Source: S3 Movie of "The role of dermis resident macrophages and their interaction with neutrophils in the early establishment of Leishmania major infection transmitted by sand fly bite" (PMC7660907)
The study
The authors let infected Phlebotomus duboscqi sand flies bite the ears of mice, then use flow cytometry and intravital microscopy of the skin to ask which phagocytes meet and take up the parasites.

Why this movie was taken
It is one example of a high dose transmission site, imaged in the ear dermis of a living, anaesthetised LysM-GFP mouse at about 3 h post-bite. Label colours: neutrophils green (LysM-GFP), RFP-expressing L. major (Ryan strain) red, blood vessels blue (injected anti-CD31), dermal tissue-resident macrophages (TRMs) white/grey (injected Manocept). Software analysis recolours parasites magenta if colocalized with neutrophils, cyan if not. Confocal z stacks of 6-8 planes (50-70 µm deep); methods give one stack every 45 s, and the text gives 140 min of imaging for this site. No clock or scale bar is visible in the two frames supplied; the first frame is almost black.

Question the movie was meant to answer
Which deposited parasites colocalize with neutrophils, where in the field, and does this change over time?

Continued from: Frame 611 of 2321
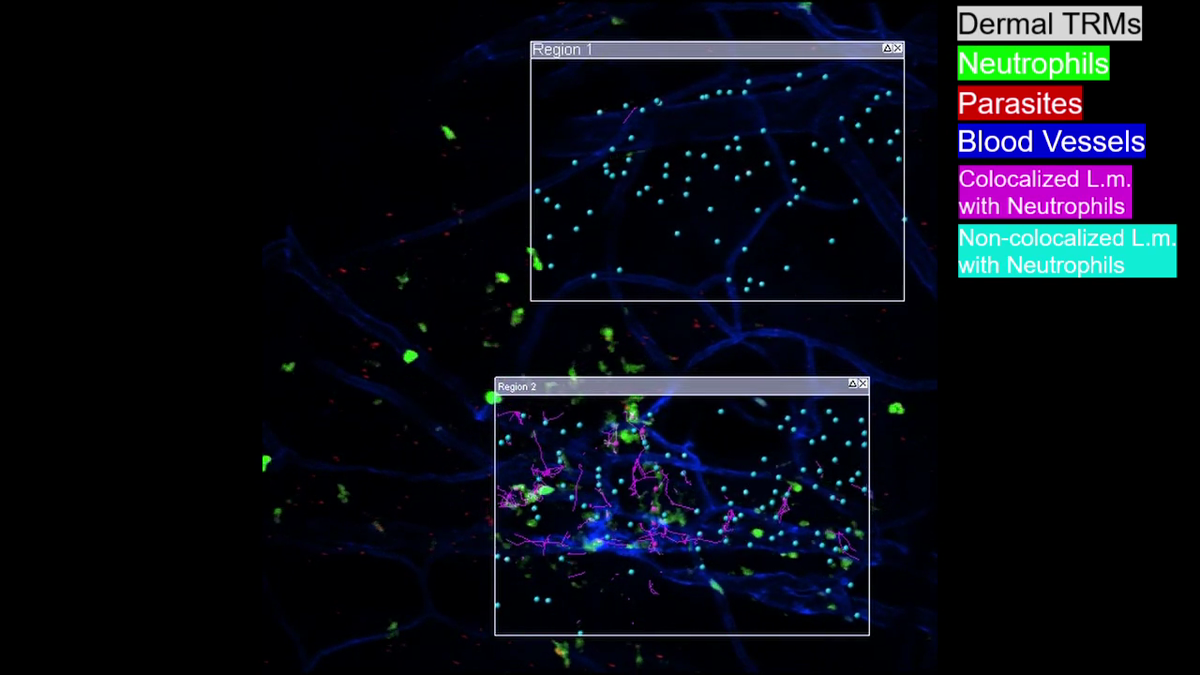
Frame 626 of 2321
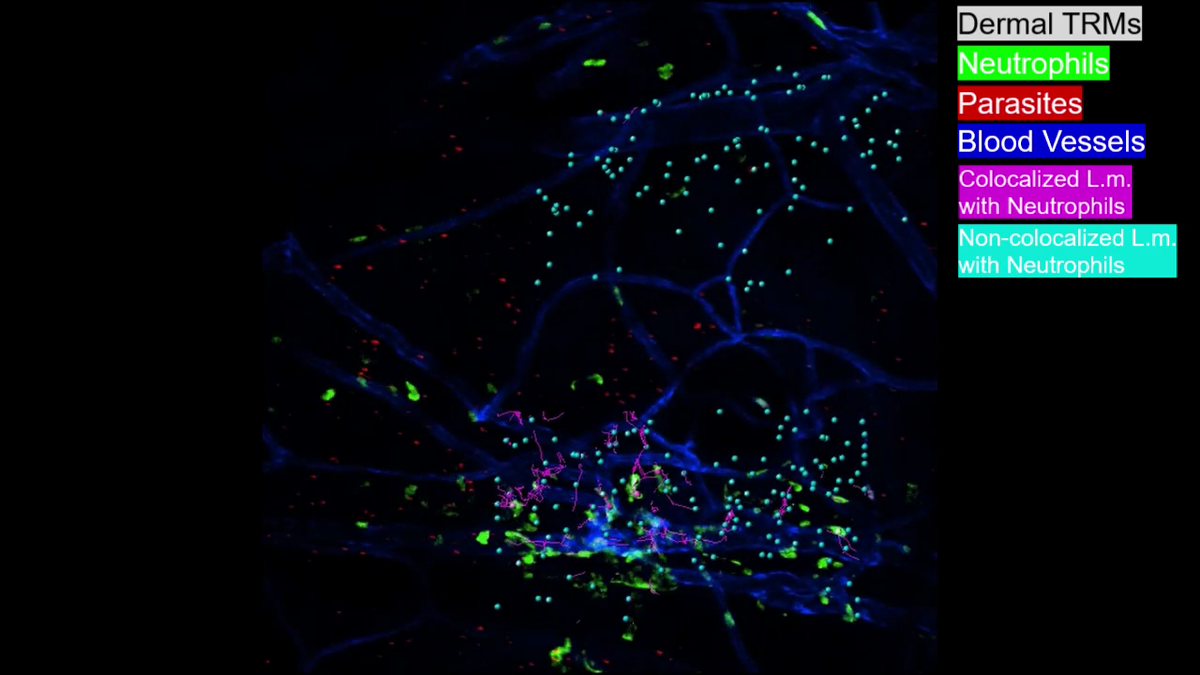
The neutrophils have not re-formed their swarm. The view has cut and faded in on the early pattern, with GFP-positive cells banded along the core vessel, few in the gap toward Region 1, and the ring-like cell inside the vascular loop reshaping again, so the recording has probably restarted.

That puts the early and late states side by side. Neutrophils spread from the core band into the surrounding dermis over the session. In Region 1, most non-colocalized *L. major* occupy nearly the same places early and late, so the distant deposit was largely stationary and unengaged. Around the core, non-colocalized parasites are denser now than at the late time, which strengthens the case for local loss there, probably through neutrophil uptake or carriage, though lost detection remains possible. The pale cell between vessels is also in the same place at both times, so it is fixed in the tissue, but that alone doesn't make it a macrophage.

The winding tracks already look full-length, confirming that they summarise a longer period.

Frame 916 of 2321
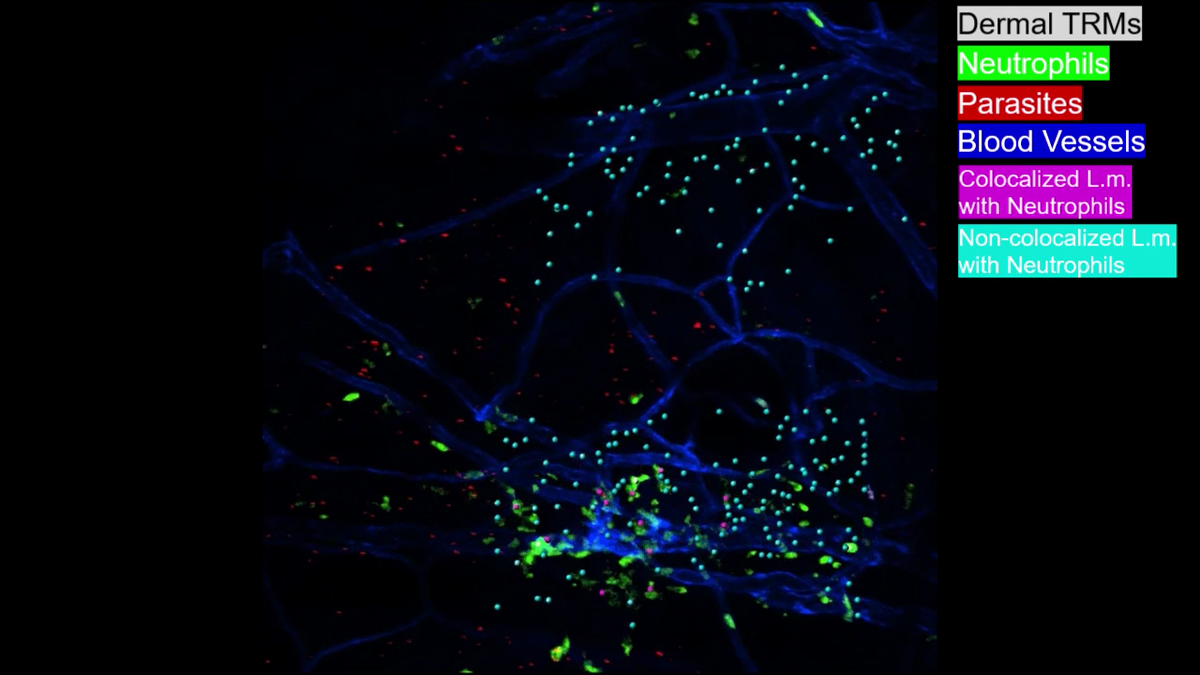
The swarm replays its outward spread, then the recording returns to an early state. Neutrophils leave the band along the core vessel, collect on the flank and at the capillary fork, then scatter into the dermis toward Region 1. The cells now sit back in the dense flank clump and curved core group seen soon after the start, so this is another restart, not a retreat.

During the replay, a lone neutrophil crawls along the Region 1 vessel and passes over the whole short colocalized track. A pale mark rides inside it from one end of the track to the other, and stationary parasites beside the path are left in place. This fits a patrolling cell carrying a parasite along the vessel, although spill-over from its own bright signal could also be scored as colocalization.

With tracks removed, the early imbalance is plain: only about ten to twenty *L. major* are marked colocalized, essentially all among or beside neutrophils around the core, against many more non-colocalized ones, and none I can make out in Region 1. Capture is therefore probably local and incomplete at this stage. The tracks extended beyond these positions, as expected if carriers travel outward, although later captures there would look similar.

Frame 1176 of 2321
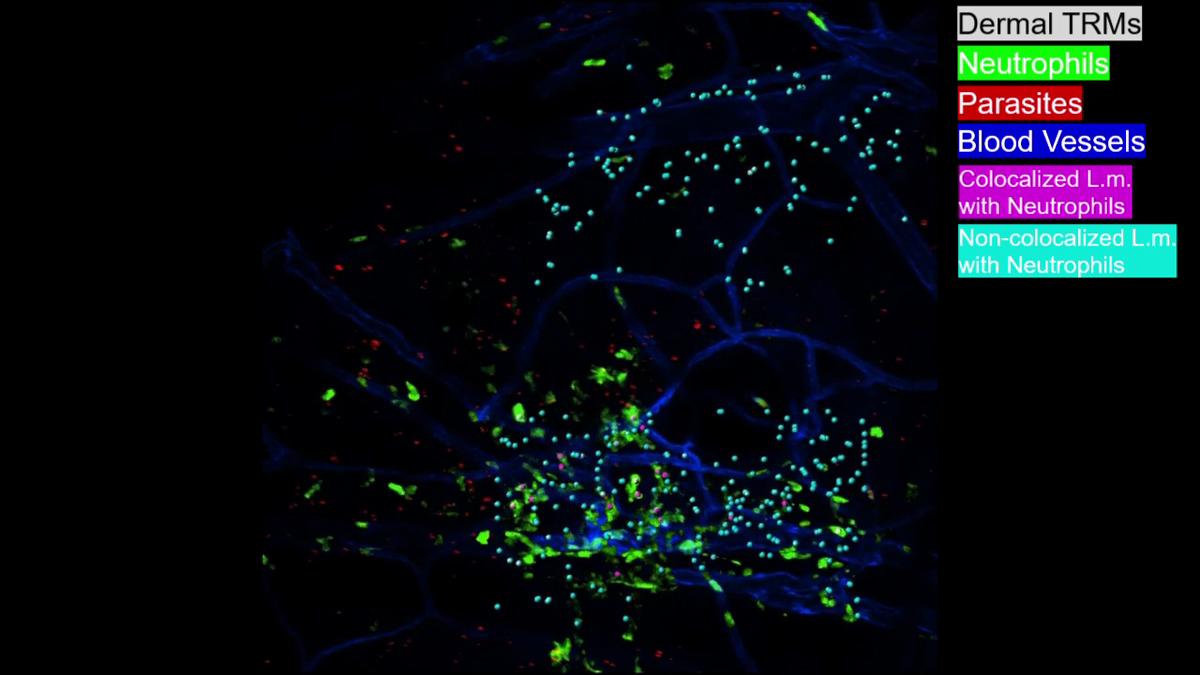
Neutrophils leave the bite core in stages, but the number of parasites they engage barely changes. The dense flank clump breaks up first. GFP-positive cells then gather on the core's outer flank and at the capillary fork, and later scatter into the dermis between the vessels. The core that looks refilled at the end is a cut in progress: the late, scattered pattern is overlaid on the early, clumped one, so neither arrivals nor an expanded swarm can be inferred.

Colocalized *L. major* appear within each new cluster, yet their number keeps fluctuating around fifteen to twenty with no rise. Contacts probably turn over, or captured parasites go undetected, rather than building up steadily. In Region 1, a neutrophil crawls along the large vessel with one colocalized mark inside it, and the parasites it passes keep their places.

Before the overlay, non-colocalized parasites thin by about a quarter in the core half of Region 2, but only by about a tenth in its far half and less in Region 1. That is consistent with some local uptake or displacement beside general fading. Their apparent recovery in the last frame comes from the overlay.

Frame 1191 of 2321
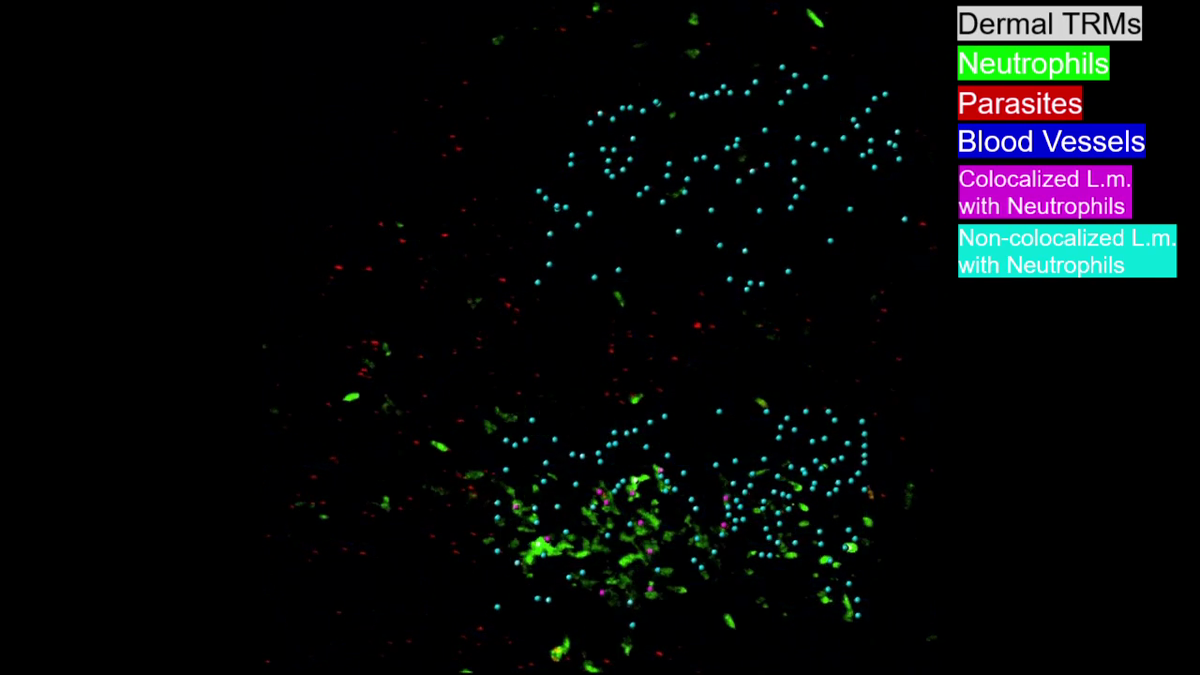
The vessels and swarm have not collapsed; the recording has restarted without its vessel channel. CD31 signal fades from every vessel at once, while the scattered neutrophils at the capillary fork and in the gap toward Region 1 fade where they stand instead of crawling away. The neutrophils that remain are banded along the core and clumped on its flank, the arrangement seen early in the recording. Many parasites hold their positions through the change, so the site itself hasn't moved.

Within the early state, neutrophils are again active: a stretched band draws toward the compact flank clump while neighbours change shape. About a dozen colocalized *L. major* lie among or beside these cells, and none I can make out appears in Region 1.

The isolated cell inside the vascular loop turns yellow-green once CD31 is gone. It therefore emits in the GFP and RFP channels as well, so its pale tone is not specific Manocept label and autofluorescence is likely.

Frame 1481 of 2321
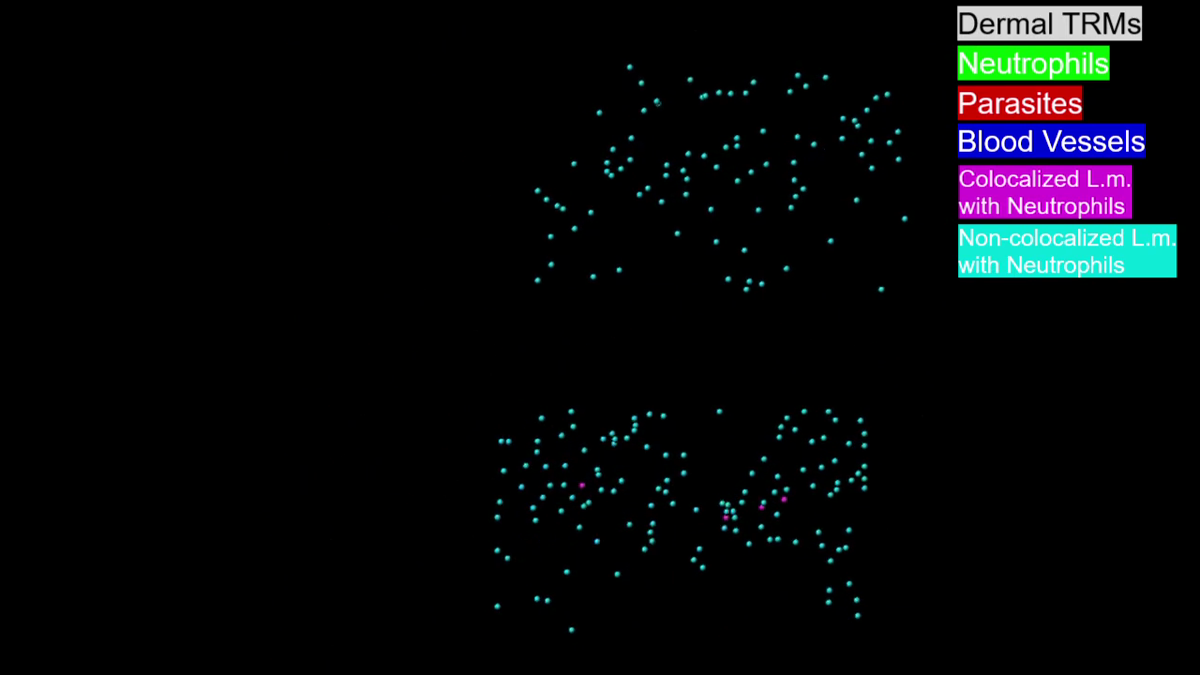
The neutrophil swarm reaches new parasites before they register as colocalized. GFP-positive cells leave the dense clump and gather on the outer flank, then pack around the capillary fork, where the nearby *L. major* are at first mostly non-colocalized. Several colocalized parasites appear there as the cluster persists and spreads, so capture probably needs individual contact once cells arrive. Elongated neutrophils cross Region 1, and one of them carries a colocalized mark for a short way along the large vessel before leaving.

This repeats the earlier sequence without CD31. Region 1's non-colocalized parasites decline slightly, although neutrophils are scarce there; bleaching or lost detection fits that better than uptake. The core half of Region 2 loses proportionally more.

The fluorescence channels have now been removed and the recording has jumped back to its middle, so the swarm has not vanished. Only about four colocalized parasites are marked at this instant, all in Region 2, although fifteen or more were marked in the frames just before it. The dip is sudden and affects most of the swarm side together, so a momentary failure to score overlap is likelier than release.

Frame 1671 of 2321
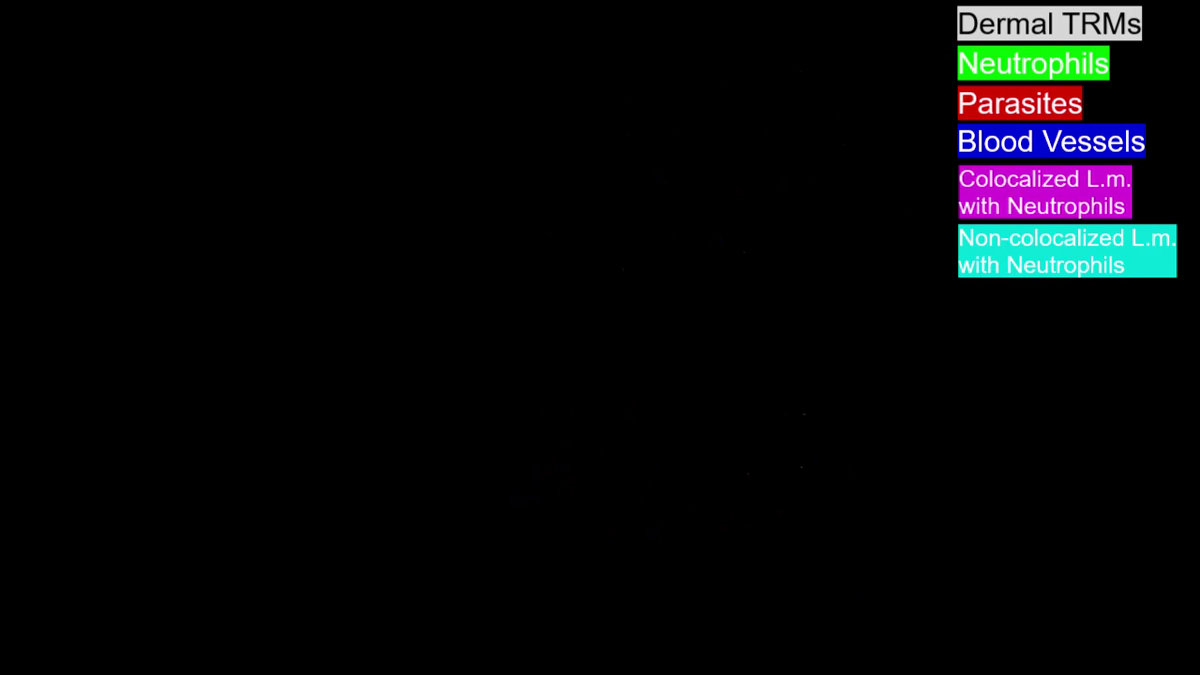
Neutrophils keep a steady number of *L. major* engaged, while the parasites involved keep changing. The low count at the start recovers at once: colocalized parasites are back to about fifteen by the next moment I can see and then fluctuate, mostly between 12 and 20, without a trend. About five in six lie in the core half of Region 2, probably where the swarm sits, though neutrophils are not displayed here; the far half stays mostly non-colocalized. In Region 1, one parasite registers briefly and does so again much later at the same spot, and another does so once. These look like repeated passing contacts with a fixed parasite, not stable capture.

More than half of the colocalized marks last for only a single sampled moment, while a few keep their places for most of the interval. Most contacts are therefore probably transient, or hover at the software's threshold, and a few neutrophils may hold parasites in place.

After the momentary dip, non-colocalized parasites thin only slightly, by about a tenth or less in each area. Bleaching or lost detection could explain that, so this stretch adds no case for local clearance.

The final darkness is a transition, not parasite clearance.

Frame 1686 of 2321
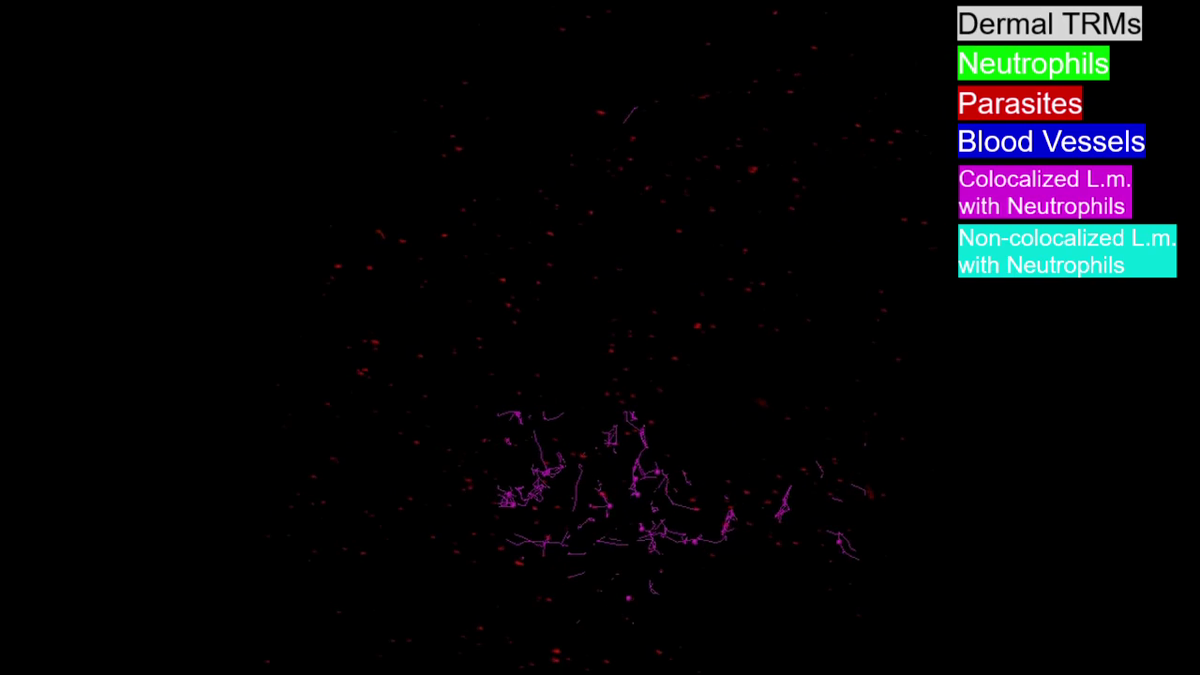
Neutrophil-associated *L. major* are confined to a small part of a much wider, mostly stationary deposit. RFP-positive parasites fill the dermis on all sides, and recognisable ones hold their places as the view fades in on another restart. The tracks of colocalized parasites crowd into Region 2, with just one short track in Region 1. Some tracks are compact tangles, as expected if carriers search locally or parasites are held in place. Others are long and fairly straight, probably made by neutrophils crawling along the core vessel, although neutrophils and vessels are hidden here.

Below the core, the colocalized mark passes from one parasite to another a short distance away, and RFP signal stays at both places. One contact therefore ended as another began nearby; the parasite wasn't carried. Some track segments probably arise this way too.

Many parasites lie among the tracks without following them, so capture is patchy even here. The tracks also stop along straight edges, so analysis was probably confined to the boxed regions; their absence elsewhere can't show that neutrophils ignored those parasites.

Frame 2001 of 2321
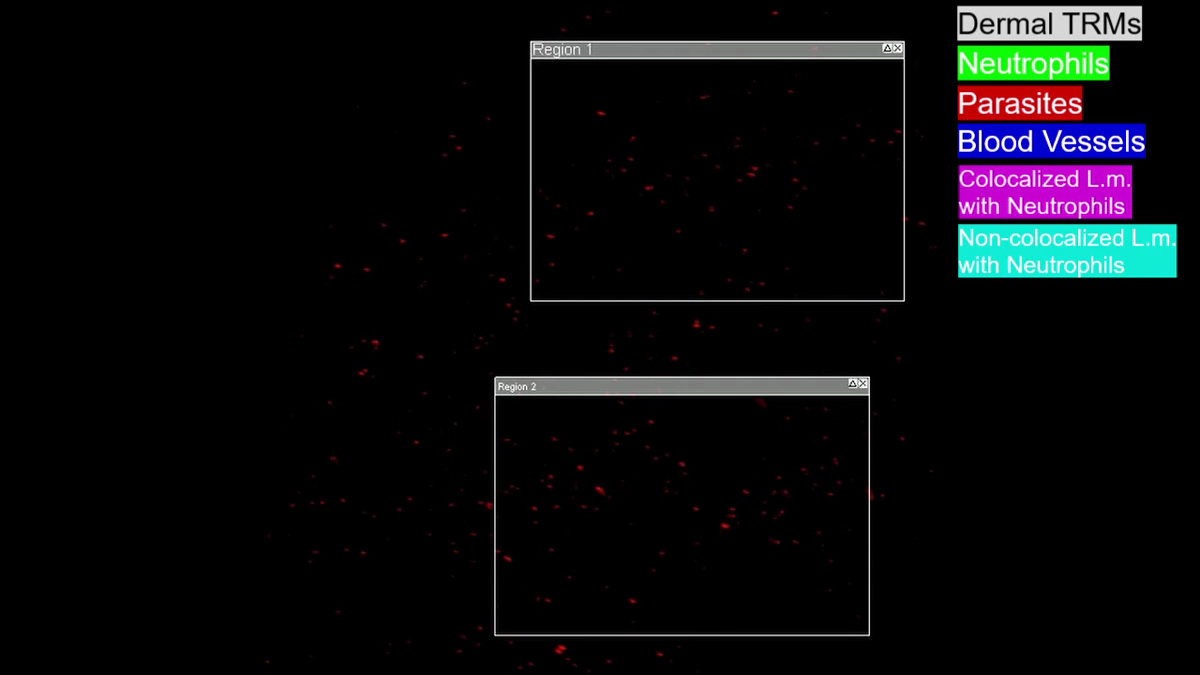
Neutrophil-associated *L. major* turn over along their tracks while the wider deposit stays in place. In Region 2, colocalized parasites appear at new points along several tracks and vanish from others, without a clear common direction. This fits repeated short encounters or local carriage better than one-way transport out of the bite. In Region 1, one colocalized mark appears at the lower end of the short track, moves to the upper end and disappears. A neutrophil crawled along exactly this path at the same stage of an earlier replay, so it probably carried the mark with it; no RFP-positive parasite is visible at the starting end beforehand, so a parasite it already held, or signal from the cell itself, could explain it.

The analysis markers are then removed and the recording restarts, so the loss of tracks isn't release. RFP-positive parasites remain throughout both regions, including around the core. Nearly all recognisable ones in Region 1 and most outside the boxes hold position, while several inside the core half of Region 2 shift or drop out, as neutrophil jostling or carriage could cause. RFP persistence suggests that encounters have not rapidly destroyed most parasites; in other work, *L. major* survives inside neutrophils (PMC5664244). With GFP hidden, free and captured parasites can't be distinguished here.

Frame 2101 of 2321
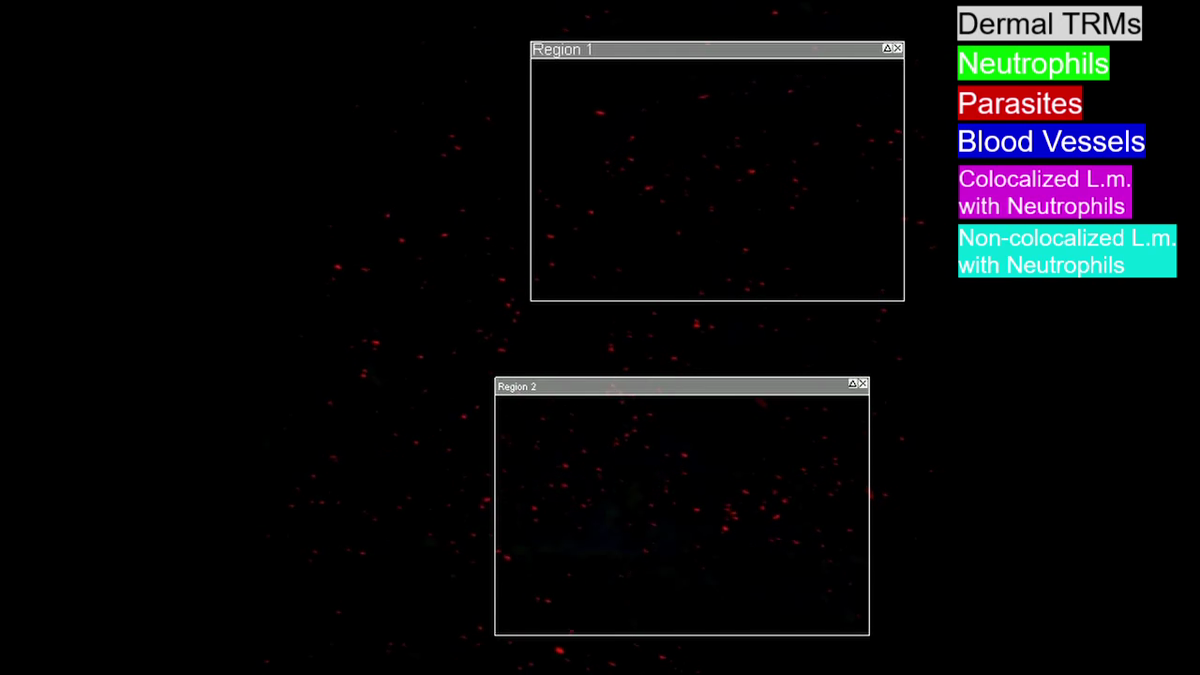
*L. major* near the bite core keep being rearranged, while the rest of the deposit stays anchored. The brightest RFP-positive parasites in the core half of Region 2 first shift slightly, then can't be followed as others appear nearby. A looser group farther along the region changes into a tighter cluster. A lone parasite below the core moves about its own length and then drops out of view. Recognisable parasites in Region 1 and outside the boxes hold position through all this, so tissue drift can't explain it. Crawling neutrophils probably carry or jostle these parasites, since this is where colocalization was concentrated, but GFP is hidden and movement in depth could also contribute.

I saw only slight shifts here last time; the local turnover is larger than that.

Many Region 1 parasites dim without moving, which fits bleaching or focus change better than killing. The faint haze now at the core is probably the vessel channel fading back in, not new leakage.

